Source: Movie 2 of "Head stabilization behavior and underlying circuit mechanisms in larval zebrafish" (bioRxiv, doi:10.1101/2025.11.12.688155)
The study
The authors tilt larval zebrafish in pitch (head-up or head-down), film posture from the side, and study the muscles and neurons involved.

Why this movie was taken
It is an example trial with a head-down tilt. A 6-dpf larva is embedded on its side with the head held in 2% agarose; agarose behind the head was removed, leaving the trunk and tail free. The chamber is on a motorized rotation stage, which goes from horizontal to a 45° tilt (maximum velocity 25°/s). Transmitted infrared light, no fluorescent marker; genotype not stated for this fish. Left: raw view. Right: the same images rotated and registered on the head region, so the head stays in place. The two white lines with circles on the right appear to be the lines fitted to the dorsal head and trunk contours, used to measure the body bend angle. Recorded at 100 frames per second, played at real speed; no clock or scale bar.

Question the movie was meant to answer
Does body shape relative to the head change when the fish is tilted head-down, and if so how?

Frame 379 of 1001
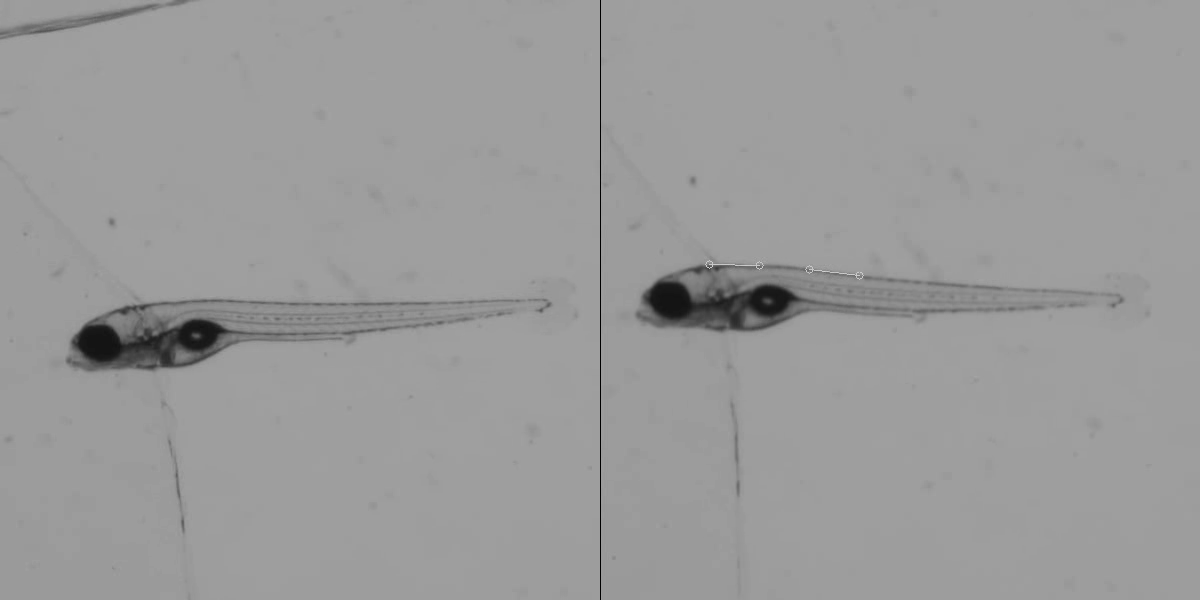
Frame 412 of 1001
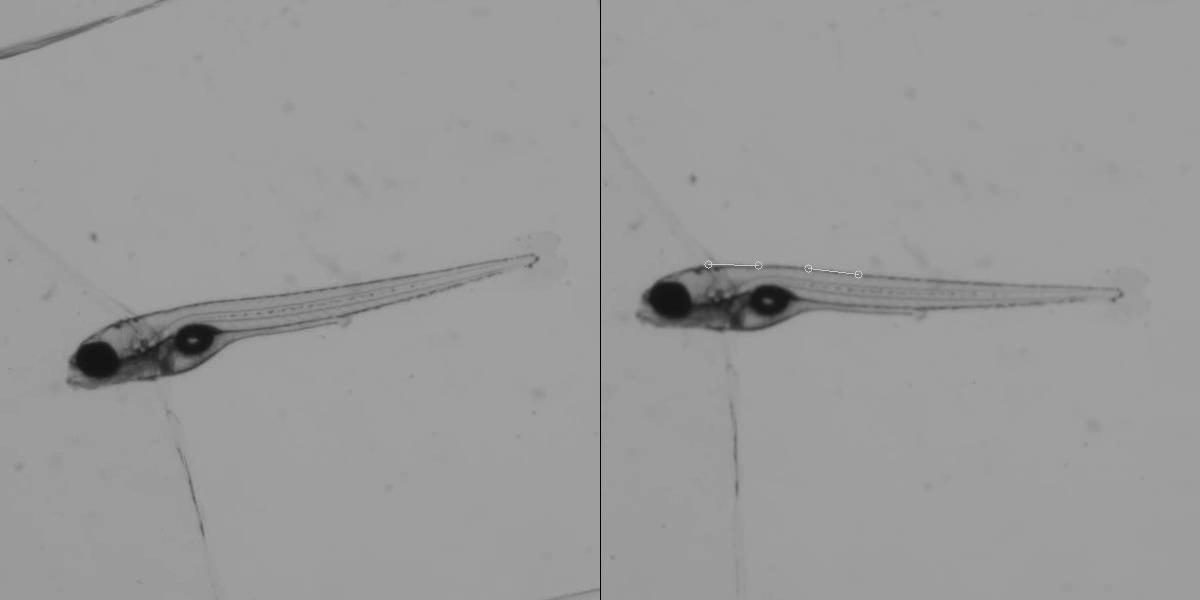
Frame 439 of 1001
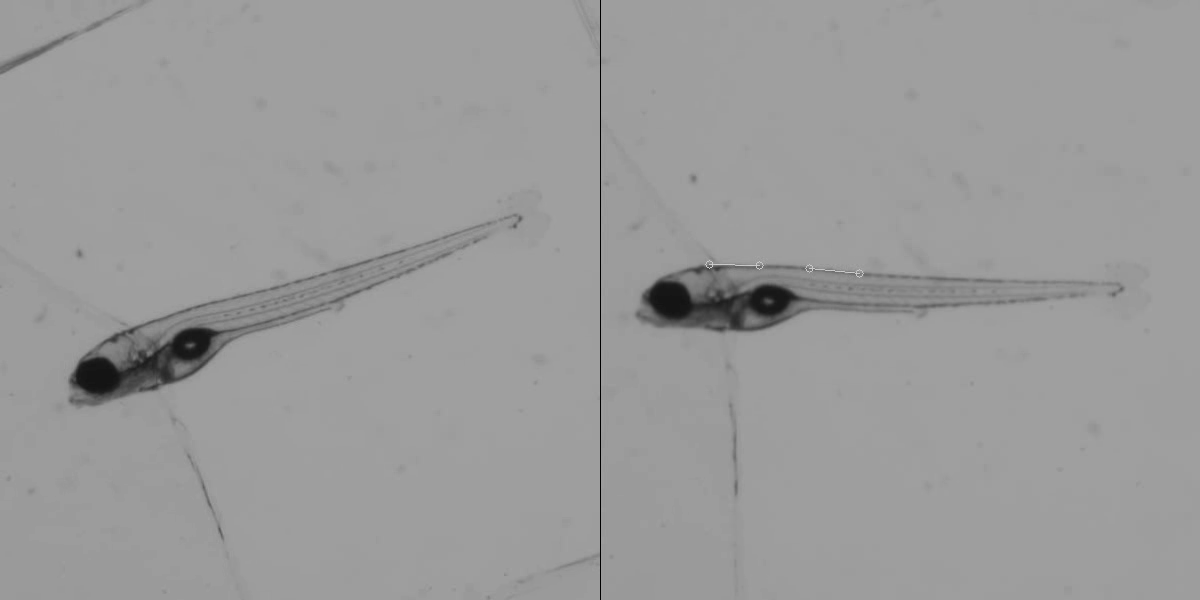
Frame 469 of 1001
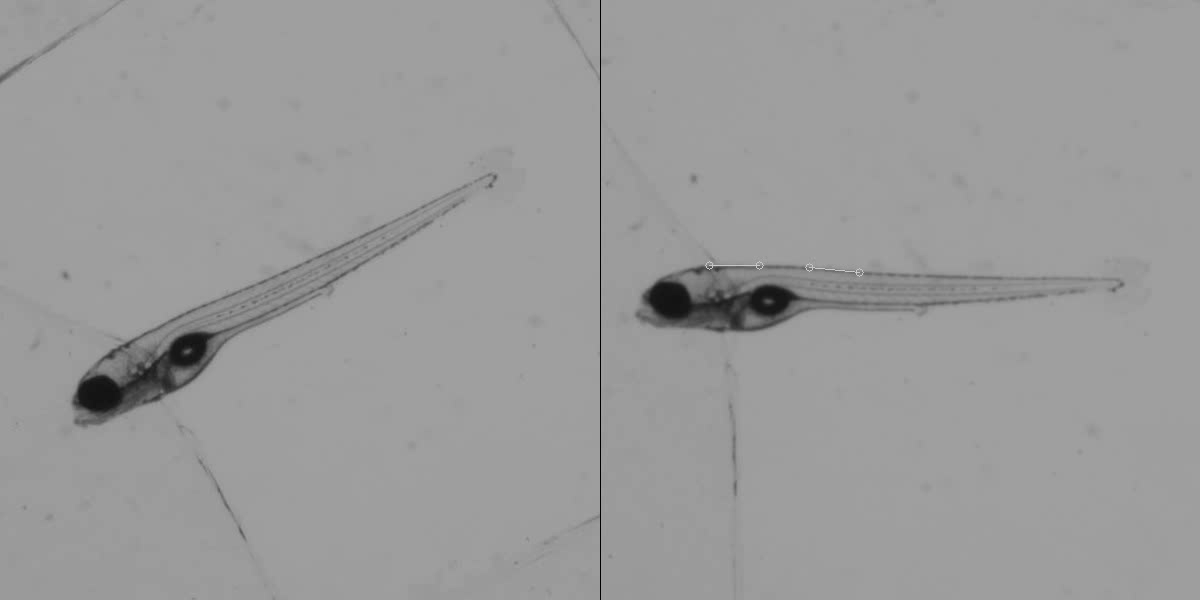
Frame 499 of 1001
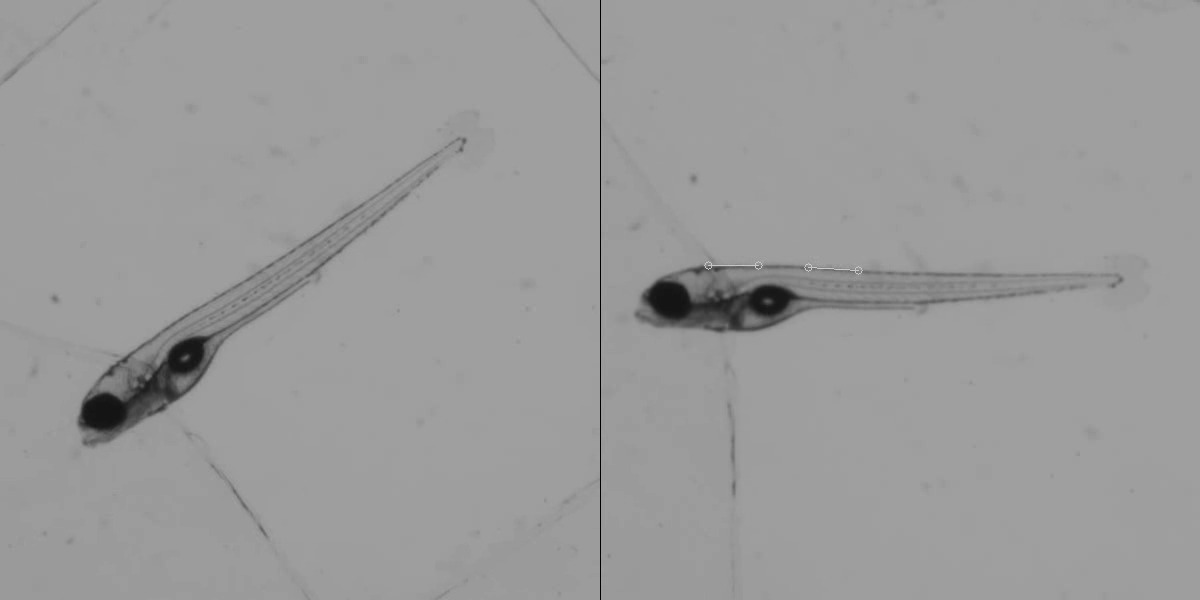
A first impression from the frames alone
The bend follows the sine of head angle with a short lag, favouring a delayed otolith-like signal over a threshold. The notes leave open whether the late onset is an angle threshold or a delay. Their own measurements partly separate these. The bend was about 1.2, 2.5, 3.6, 4.5, 5.8 and 7.0° at head pitches of about 12, 19, 26, 34, 41 and 45°. A bend proportional to the sine of head pitch about 5° earlier, scaled to the final value, predicts about 1.2, 2.4, 3.5, 4.8, 5.8 and 7.0°. At the stage's top speed 5° is about 0.2 s. The bend also gains about 1.2° over the last 4° of tilt, roughly twice the preceding gain per degree, as a lagging response would when rotation slows. A linear 5° threshold scaled to the peak would give about 5.1 and 6.3° at 34 and 41°, above the measured values. Gravity shear on a utricle varies approximately with this sine. Six approximate points from one trial cannot prove the model, and decay during the ramp could alter the fit.

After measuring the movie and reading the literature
Fish body bend trails tilt; cause not settled
When a larval zebrafish with its head held is tilted nose-down, its trunk bends upward a few tenths of a second behind the tilt, but the two single ramps available cannot show whether this is a delayed gravity signal, a small angle threshold, slow muscle build-up or drag from the water.

A larval zebrafish whose head is held still bends its trunk dorsally when tilted nose-down. The first reader proposed that the bend follows the sine of head pitch after a short delay, as a delayed otolith signal would, and that this argues against a threshold. The test that would decide this, ramps at several speeds, is not in any of the three movies, so the cause stays open.

The measurement itself is confirmed. I tracked head and trunk by registration, with 0.03 deg baseline noise. Taken against the chamber, the bend is 2.6, 4.4 and 5.8 deg at frames 439, 499 and 535, as the reader found; my main head region, which deforms slightly, gives values about 10% smaller, and the fits use those. The late catch-up is real: gain roughly doubles as the stage slows. The head-up movie shows the same trailing, so a lag is needed in 2 of 2 trials, one per direction.

The inference is weaker. A sine taken '5 deg earlier' is a 5 deg threshold by construction. Fitted in time, a lagged sine and a lagged line are indistinguishable head-down, though a sine is favoured head-up; a threshold is not rejected on either ramp by bootstrap. Lagged models predict early bend that is absent in both trials, and a small threshold plus a lag has the lowest error, with one more parameter and no significance test.

Part of the lag may be motor. In one optogenetic trial, nMLF activation bends the trunk within 40 ms with a mean delay of 0.14 s. That response alone does not fit; with a threshold it does, but the two trials need different thresholds. It comes from another fish and, for head-down tilts, another pathway.

Water drag is a live rival. A slow acceleration term replaces the lag head-down and fits better than my preferred model (0.113 vs 0.122 deg). Mostly flat traces after TAN ablation or nMLF transection argue against a large passive part, but residual flexion there, and more after SCA ablation, does not exclude 0.65 deg. No model explains the mid-ramp slowdown and re-acceleration seen in both trials.

The paper plots such traces (Figs 2D, 4B, 5C, 7B, S4B); I found no lag, sine or threshold analysis in what I read. Figs S1 and S6 remain unopened. The group's roll study already reports a bend growing with tilt and declining at constant tilt. This is a delayed, graded reflex of a known kind with an undecided cause.

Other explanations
1. Delayed sine of head pitch (otolith-like), about 25%. For: 0.119 deg in Movie 2; beats lagged linear in Movie 1 (MSE difference 0.012, CI 0.003-0.024). Against: not separable from lagged linear in Movie 2; predicts absent early bend; lag differs between trials (0.23 vs 0.34 s).

2. Passive trunk or water lag contributing to the apparent delay, about 20%. Both flexions move the trunk the way the stage turns, so drag would hold it back at the start and push it on at deceleration. For: unlagged sine plus filtered acceleration (1.6 s, peak 0.65 deg) gives 0.113 deg in Movie 2; the same re-acceleration at stage slowing occurs in 2 of 2 trials. Against: it needs 1.4 deg in Movie 1; instantaneous acceleration adds little; example traces are nearly flat in nMLF-transected head-up trials and most TAN-ablated trials. These controls are imperfect: one of five TAN-ablated head-down trials rises about 2 deg, most ablated or transected fish keep roughly 0.3-2 deg of maximum flexion and SCA-ablated fish keep about 1-3.5 deg. A 0.65 deg passive part in Movie 2 is therefore not excluded.

3. Pure angle threshold, about 5%. For: abrupt start; bootstrap does not reject it on either ramp (Movie 1 threshold minus linear-lag -0.003, CI -0.07 to 0.05). Against: in Movie 1 bend rises 0.6 deg after the stage stops; gain rises as the stage slows.

4. Adaptation, velocity sensitivity or other shaping, about 5%. Bend decays from 6.28 to 4.44 deg, so adaptation is real, but adding it barely improves the Movie 2 ramp fits; in Movie 1 it cuts the lagged linear error from 0.184 to 0.150.

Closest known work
PMC10006170 (opened) is nearest: the same group's roll-tilt reflex. Bend increases as head tilt increases and decreases once tilt is constant at 20 deg. Same: graded bend with adaptation in head-embedded larvae. Differs: roll, lateral bend; no lag or sine fit in the passages read. What is left as new is only the estimate of lag and onset for pitch, from one trial per direction.

PMC9772181 (opened by word search): utricular hair cells and ganglion neurons respond to static pitch and roll tilt; no trunk behaviour in the passages read.

PMC9908314 (opened by word search): vestibulospinal response scales linearly with roll step size; neurons, not behaviour.

PMC2941499 (opened by word search): eye movements to +/-45 deg tilt at 0.25 Hz need the utricular otolith; eye, not trunk.

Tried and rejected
The reader's test cannot separate delay from threshold: sin(pitch - 5 deg) is a fixed angle offset, so it tests curvature; and the 45 deg prediction uses the unshifted sine (the offset sine gives 5.70 deg there against 6.01 measured). My own earlier statement that the reader's later values are 11-14% too large was wrong: it came from my head region (see details). Head slipping in agarose: small. Repeated frames: none among kept frames. Bend travelling along the tail: in Movie 2 segments agree within about 0.2-0.4 deg, but in Movie 1 the first trunk segment differs from the tail by up to 3 deg, so curvature there is spread further back. A background spot failed to track and was discarded. Low-pass fits were worse than a pure lag on both ramps.

